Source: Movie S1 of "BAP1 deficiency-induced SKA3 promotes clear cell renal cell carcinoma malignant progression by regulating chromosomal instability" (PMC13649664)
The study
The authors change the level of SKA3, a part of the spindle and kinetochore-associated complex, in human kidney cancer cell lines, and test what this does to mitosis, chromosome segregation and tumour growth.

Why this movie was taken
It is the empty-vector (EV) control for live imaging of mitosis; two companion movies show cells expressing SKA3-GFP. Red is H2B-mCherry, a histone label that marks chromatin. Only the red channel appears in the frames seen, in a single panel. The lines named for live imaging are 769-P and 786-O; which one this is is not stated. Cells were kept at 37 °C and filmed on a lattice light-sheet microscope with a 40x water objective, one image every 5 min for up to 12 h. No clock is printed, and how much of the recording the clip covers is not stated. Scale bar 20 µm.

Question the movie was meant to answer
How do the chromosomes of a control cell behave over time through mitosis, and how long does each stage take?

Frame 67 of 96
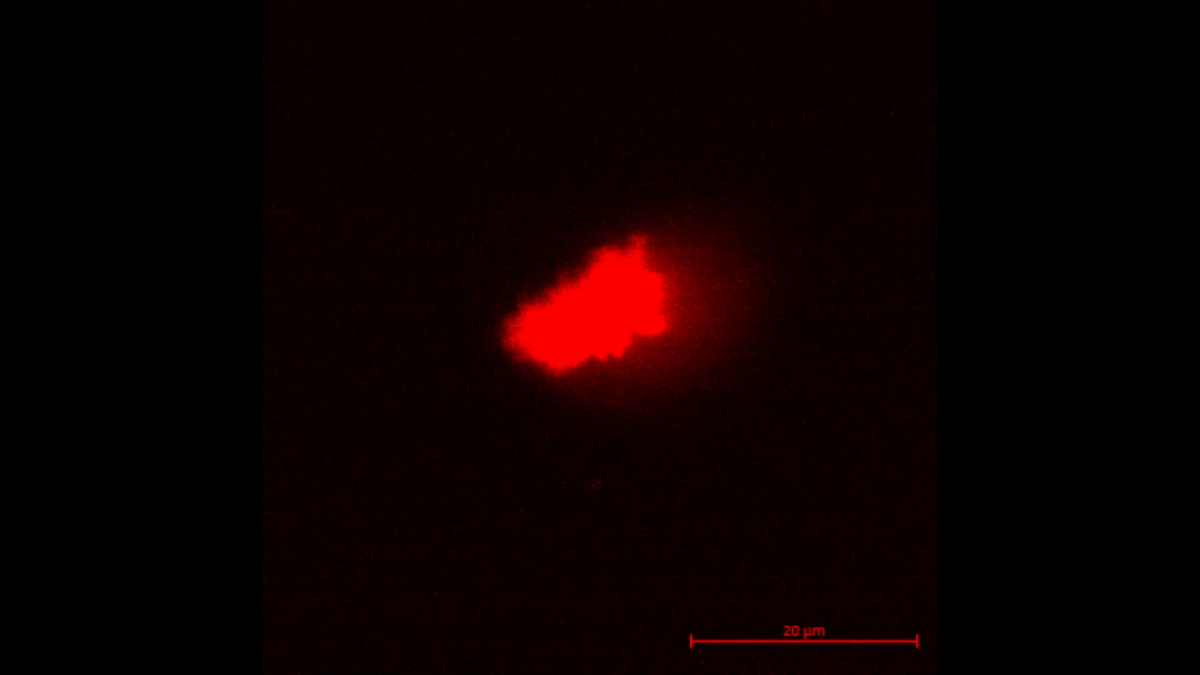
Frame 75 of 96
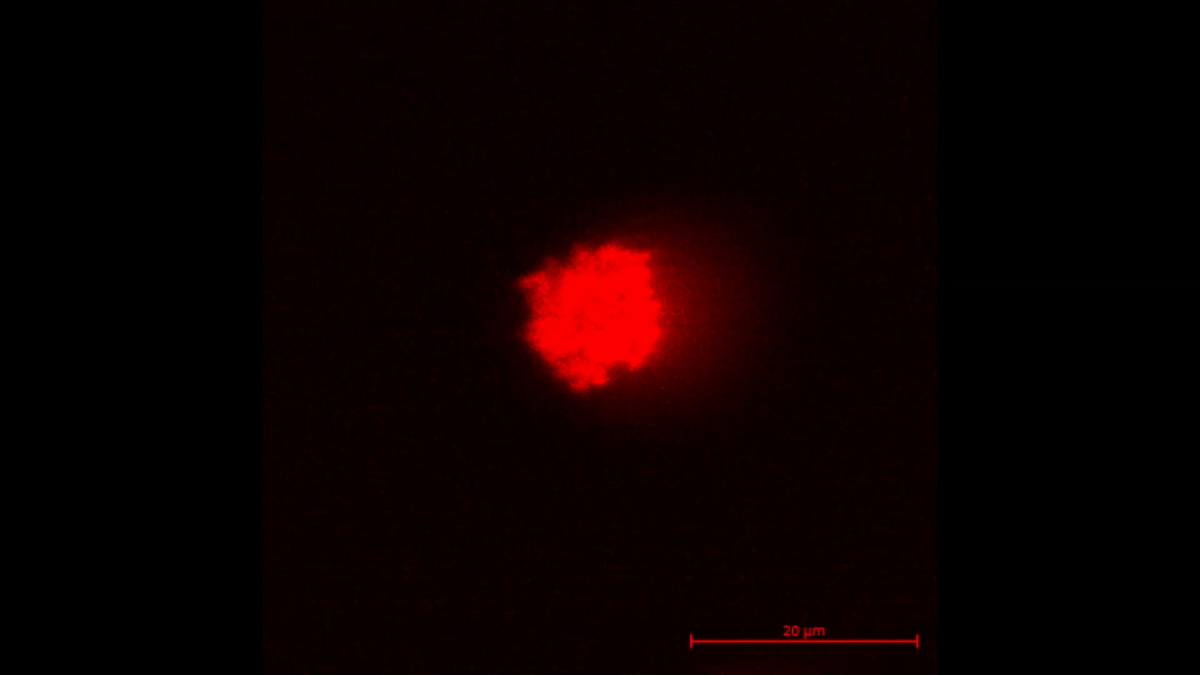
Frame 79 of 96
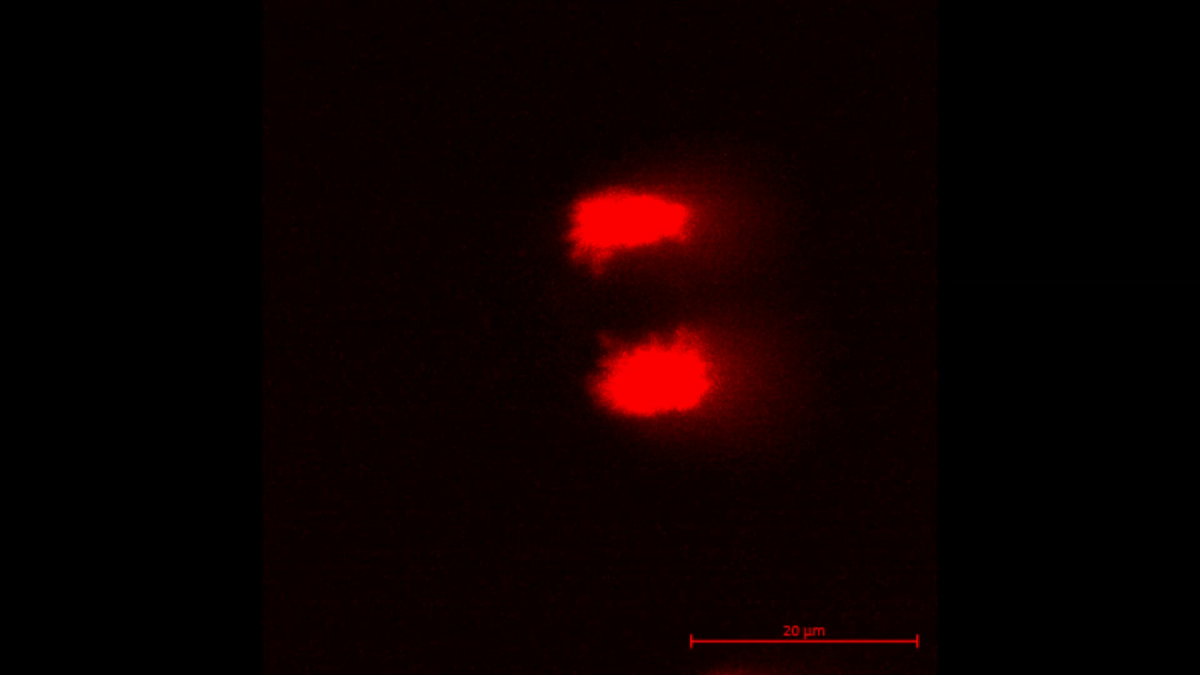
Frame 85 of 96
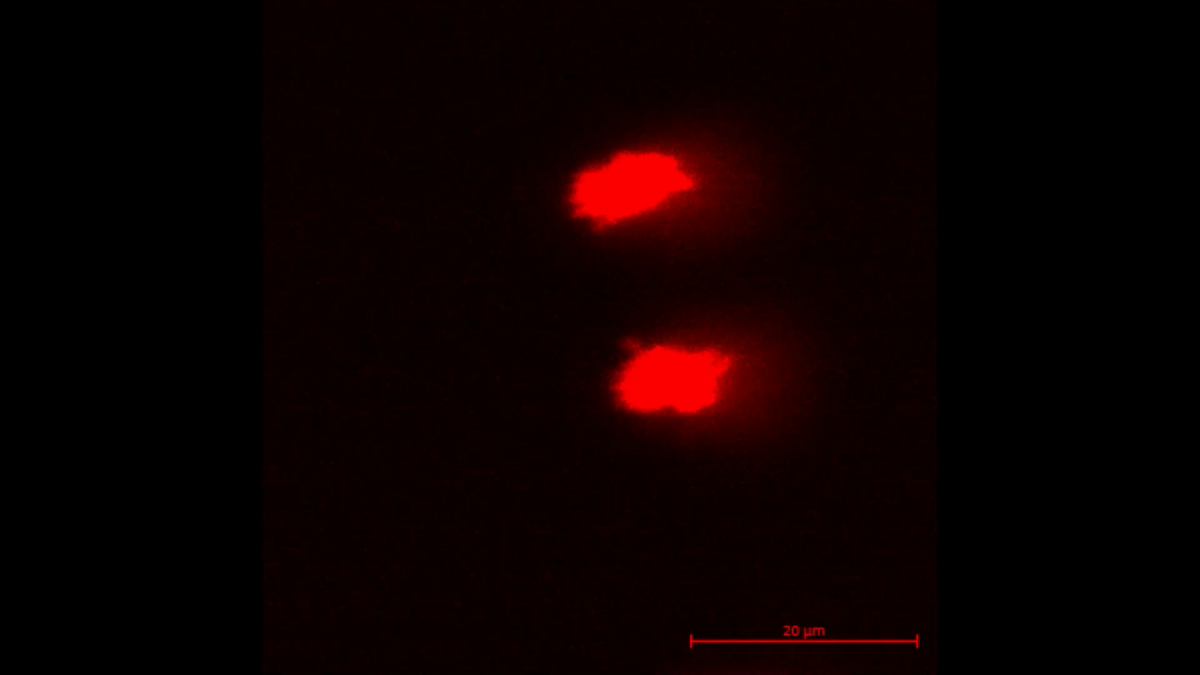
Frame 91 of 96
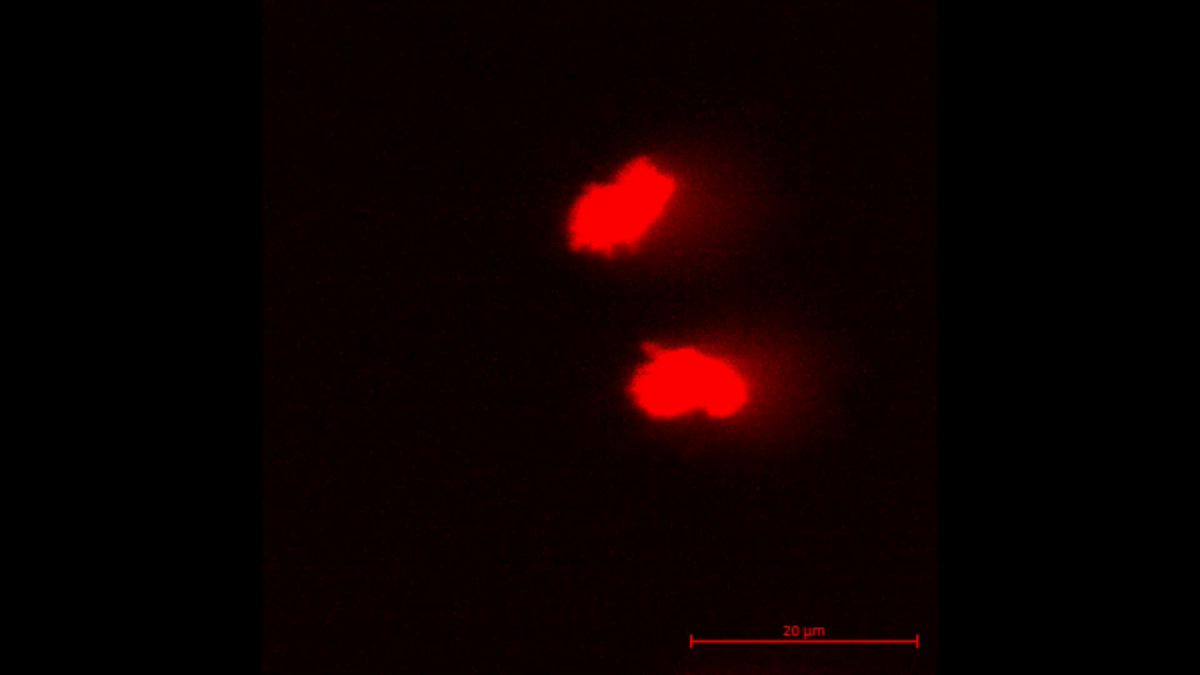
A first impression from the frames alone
Edge-on plate becomes a rounded, gap-containing disc for one image, then the sister sets lie apart in the image plane. Seen: a band about 14-15 µm long is replaced by a disc about 12-13 µm across with dimmer gaps inside. One image later there are two sets about 14 µm apart along an axis in the image plane. Reading A (inference): the spindle or the whole rounded cell tips nearly 90° and swings back within two acquisitions, right at anaphase onset. Reading B (inference): the disc is early anaphase seen obliquely. Two sister plates, each roughly 5-6 µm thick and still touching, would also fill about 12 µm, and this leaves less distance to open in the last interval. Reading C: the plate briefly loses order. A would be an unusually late and large reorientation; B would move anaphase onset 5 min earlier and change the control timing the movie is meant to supply.

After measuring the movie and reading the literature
Chromosome plate looks round just before it splits
In the one control kidney-cancer cell filmed, the band of lined-up chromosomes looks round in a single picture and five minutes later has split into two sets; a brief tilt of the plate is the likeliest reason, but the film cannot rule out that splitting had already begun.

The deciding tests cannot be run: this movie has no spindle-pole or centromere marker, no depth view, and a clipped red channel. One measurement also speaks against the reading I favour.

What is seen is firm but rests on one image of one EV cell. The movie is 16 images held for six frames each, 5 min apart by the figure's labels. At 60 min the band (15.4 x 8.6 µm) becomes a near-round patch (12.6 x 11.4 µm) with its centre almost unmoved; at 65 min two sets lie 14 µm apart. The shape change survives every threshold tried. The gaps are shallow and scattered.

The likeliest account, about 55%, is an unsplit plate tilted toward the viewer. The patch is widest and brightest in the middle and dim at its poleward edges, without waist or trough, whereas real sister images slid together have a flat or slightly waisted outline. The following 14 µm step needs no earlier start: in 2 of 2 companion movies an unsplit plate is followed one image later by sets about 14 and 16 µm apart. One Movie 3 daughter turns face-on in one interval, so fast tipping is possible and detectable, though that is after anaphase.

Against tilt, the plate's long axis drops by almost 3 µm. Turning a circular plate should not shorten it, and in both companion cells the length is steady until anaphase and then falls. No companion cell tips in metaphase (0 of 2). That keeps early anaphase at about 33%: two real sister sets 5 µm apart, light summed, match the size and hide the trough. Saturation does not decide. Disorder or artefact takes the rest. 'Nearly 90°' is unnecessary; a rough model gives 37-58° from edge-on, but assumes a constant diameter that the shortening contradicts.

The source paper prints this image in Supplementary Fig. S5C as EV '60 min', row 'Normal', without comment in the passages read. A 5-min change would not reverse the order among the three cells shown. Nearest opened work is SpinX (PMC9998659): metaphase tumbling is known, usually a few degrees per 3 min in HeLa. What would be new is only a larger, late tip in one cell, which is not established. The practical point is modest: anaphase timing read from a projected outline is uncertain by one interval here.

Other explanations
B. Early anaphase with touching sister plates, in-plane or oblique, about 33%.
For: the long-axis shortening, which in 2 of 2 companion cells comes only with anaphase. Two real sister images at about 5 µm spacing with summed light give 11.8 x 11.2 µm, area 102 against 111, with no trough. So an early start is not excluded.
Against: the centre is the widest and brightest part and the poleward edges are dim; maximum projection at 5 µm would leave a 52-level trough and summing at 6 µm a 47-level one; predicted saturation 0.59 against 0.33. Saturation is weak evidence, because synthetic plates lose it both when tilted and when split.
C. Brief loss of plate order, about 8%.
For: ragged outline and gaps. Against: one image, compact body, two compact sets 5 min later with no obvious laggard.
D. Focus, section or display artefact, about 4%.
For: it is not stated whether frames are projections or single sections. Against: centroid and scale are continuous.

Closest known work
Nearest opened: PMC9998659 (SpinX; passages), which measures 3D spindle tumbling, rolling and rotation in 38 control HeLa cells held in MG132. Same: metaphase spindles tip out of plane. Differs: small tumbling (median 1.7° per 3 min, 75th percentile 3.3°), arrested cells, other line. Left as new: only a possible larger, late excursion in one cycling 769-P cell.
PMC5839792 (passages opened): spindle rotation then oscillation before anaphase in Xenopus epithelium; in the x-y plane, not tilt.
PMC3688943 (passages opened): spindle tilt and mitotic timing in HeLa in microwells; set by cell shape, not a brief excursion.
PMC6959978 (abstract in search only, a check, not opened): telophase correction of division orientation in epidermis; later stage.
PMC5349782, Larson and Bement 2017: could not be opened; known only through citations in checks.

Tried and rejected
- Saturated fraction as a test of tilt against split plates: it falls in both kinds of synthetic plate, so dropped. The summed-mode synthetic plates came out too small and were not used for size.
- Trough test: negative in image 13, but its control shows power only from about 5 µm (maximum) or 6 µm (sum) spacing.
- Waist test with real sister images: no waist in image 13; at 4-5 µm summed spacing the control waist is itself slight, so power is modest, and rows at 6 µm, and some at 5 µm, where the control splits into two objects were not used.
- Long-axis test: went against tilt.
- Total intensity: unusable, red is clipped.
- A check used a wrong Movie 2 scale; values were rescaled by 2.24, and a check repeats the plate and sister lengths with the corrected scale.
- Searches for a face-on plate immediately before anaphase found no report; a limited open-access search.

